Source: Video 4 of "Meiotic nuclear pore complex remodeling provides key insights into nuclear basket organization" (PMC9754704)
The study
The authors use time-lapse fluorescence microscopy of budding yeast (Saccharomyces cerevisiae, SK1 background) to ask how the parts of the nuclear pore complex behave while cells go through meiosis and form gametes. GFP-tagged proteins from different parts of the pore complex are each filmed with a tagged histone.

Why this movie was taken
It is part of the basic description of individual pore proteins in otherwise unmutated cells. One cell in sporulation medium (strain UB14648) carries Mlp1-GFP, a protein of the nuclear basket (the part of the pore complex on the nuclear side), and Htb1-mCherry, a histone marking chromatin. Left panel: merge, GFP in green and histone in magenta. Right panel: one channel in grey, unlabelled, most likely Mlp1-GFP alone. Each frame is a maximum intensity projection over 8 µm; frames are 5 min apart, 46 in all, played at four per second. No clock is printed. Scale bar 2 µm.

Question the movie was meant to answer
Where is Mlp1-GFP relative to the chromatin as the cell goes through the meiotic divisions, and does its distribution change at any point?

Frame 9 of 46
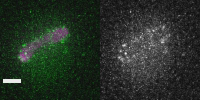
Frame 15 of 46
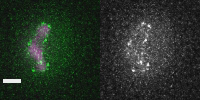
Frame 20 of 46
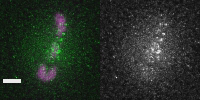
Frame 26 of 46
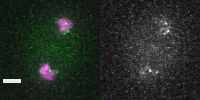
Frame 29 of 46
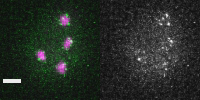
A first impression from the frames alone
A fifth, Mlp1-ringed histone compartment appears in anaphase II and empties within about 15 min. At frame 19 a dim but clear Htb1 mass sits inside the ring of Mlp1 puncta while Mlp1-poor gamete chromatin already lies on either side. It is small in frame 20, almost gone in frame 21 and absent in frame 22. My earlier notes put it at about two-fifths of the histone at 90 min, with the gamete masses gaining a similar amount. Earlier work describes excluded pores and nucleolar material as a fifth compartment. A large histone share that leaves while the Mlp1 shell stays behind is not explained by the background. It could be lagging chromatin (for example late rDNA arms) pulled out, or unbound histone leaking out and being re-imported. If it leaks, the old compartment loses its barrier at about the time Mlp1 disperses.

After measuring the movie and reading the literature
Chromosome stragglers leave the old nucleus late
As a yeast cell makes its four spore nuclei, part of the chromatin stays for 10-25 minutes in the leftover pore-rich centre of the old nucleus and then leaves, most simply because trailing chromosome arms are drawn into the new nuclei.

First, what is missing: no locus tag, free nuclear reporter or summed z-stack was available, so the cause of the emptying is untested, and my test for chromatin links came out mostly against me.

During meiosis II the yeast nuclear envelope stays continuous while four lobes pull away and leave a pore-rich remnant, the GUNC, which is later destroyed. The first reader saw histone inside this remnant and asked whether it is pulled out or leaks.

The observation holds. In the Mlp1 cell the central share of projected histone is 29, 17, 6 and -1% at frames 19-22, while gamete histone rises. Fixed circles agree. Two-fifths is too high, and the mass does not appear: it is what remains of the metaphase nucleus. Compression leaks green puncta into magenta, but frames with puncta and no histone give about zero.

It is also ordinary. The mass is present and empties in 5 of 5 cells that can be tested (main, Videos 1, 2, 3, 5); Video 9 is too coarse. Frames span 10-25 min by cell.

Trailing chromosome arms are the best explanation. The mass starts as bright as gamete chromatin in 4 of 4 cells measured, strands join it to lobes by eye in 2 of 5, and Fig. S3A shows an X of arms in one further cell. Young gametes are known to keep their rDNA and histone-bound chromatin. Against it, link profiles never exceeded the highest control line, and the Video 1 mass looks detached.

A leak to the cytoplasm is less likely but not excluded: no sustained cytoplasmic rise in 4 of 4 cells, with one small rise in Video 5 and a weak test. Free histone moving within the envelope also remains open.

On order, fixed 8-pixel circles show histone falling faster than the basket protein in 4 of 4 basket cells: in the main cell at frame 21 histone is 27% of its start and Mlp1 89%. Pom34 in Video 5 is still 110% when histone is -1%. Area-integrated basket signal does fall slightly from the first step in 3 of 3, so I claim only that histone falls faster, not that the basket is intact.

The source figures show the event, this cell included, in single slices, with Htb1 alone in Figs S3A and S7; I found no text discussing it. Nearest is King 2019. What is left as new is the time course of a transient share and its order relative to the basket, from one cell per movie.

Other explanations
1. Histone leaks to the cytoplasm and is re-imported (about 0.07). For: Video 1 mass looks detached. Against: chromatin-like brightness; no sustained cytoplasmic histone rise in 4 of 4 cells measured (main 23.9, 24.0, 22.6, 22.1; one small rise in Video 5, frame 19 to 20, 23.6 to 24.5, just as the centre empties). Maximum projection is weak for a diluted pool, so this is not excluded.
2. Free histone moving inside the continuous envelope and rebinding in gametes (about 0.1). Not excluded; argued against by brightness and by strands in 2 of 5 cells.
3. Overlap or a hidden fourth lobe as the whole story (about 0.05). Against: four separate lobes plus a centre in Videos 1 and 5, and Video 3; central histone in single z-slices in Fig. 1D and 1E at 50 min. Overlap may inflate fractions; in the main cell four lobes are not all resolved.
4. Codec leak as the whole story (about 0.01): calibrated, no net signal.
5. rDNA circles as in aged cells (about 0.02): that histone stays outside gametes until late maturation; here it clears.
Barrier-loss timing: in fixed circles histone falls ahead of the basket protein in 4 of 4 basket cells, which does not fit Mlp1 dispersal as the trigger of emptying. Polygon-integrated basket signal, however, already falls at the first step in 3 of 3 (17.7k to 14.6k; 14.8k to 11.7k; 15.4k to 13.4k), and circle radius 11 in Videos 1 and 2 gives a small early fall too, so 'histone falls faster' is safe, 'basket still intact' is not.

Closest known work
Nearest: PMC6711709 (King 2019, opened at keyword passages). Same: Htb1 marker, GUNC, five-way nuclear division, basket briefly outside nuclei then back within 30 min, young gametes retain all rDNA array and histone-bound chromatin, lasting outside histone mainly in aged cells. Differs: 15-min imaging; no transient central share that empties in the passages read. What is left as new: only the size and time course of that share, and that it falls faster than the basket signal.
PMC7529410 (opened): Pom34 with Hta1, GUNC and ESCRT-III; no transient histone in passages read.
PMC10621906 (opened): late rDNA segregation; does not film histone in the GUNC in passages read.
PMC7712896, PMC4735346 (search abstracts only): virtual nuclear envelope breakdown in fission yeast anaphase II, a precedent for leak in another species.
Fuchs and Loidl 2004: cited in King 2019, not opened.

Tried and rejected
Codec leak: real at pixel scale, no net signal. Link profiles: mostly within control range, counted against the reading. Total-histone conservation over the whole movie: totals drift, only rough. Cytoplasmic rise: none sustained, weak test. Basket order by polygon mean: confounded by changing polygon area and contradicted by integrated values, so redone with fixed circles. Video 9 as mutant comparison: dropped, one anaphase II frame.

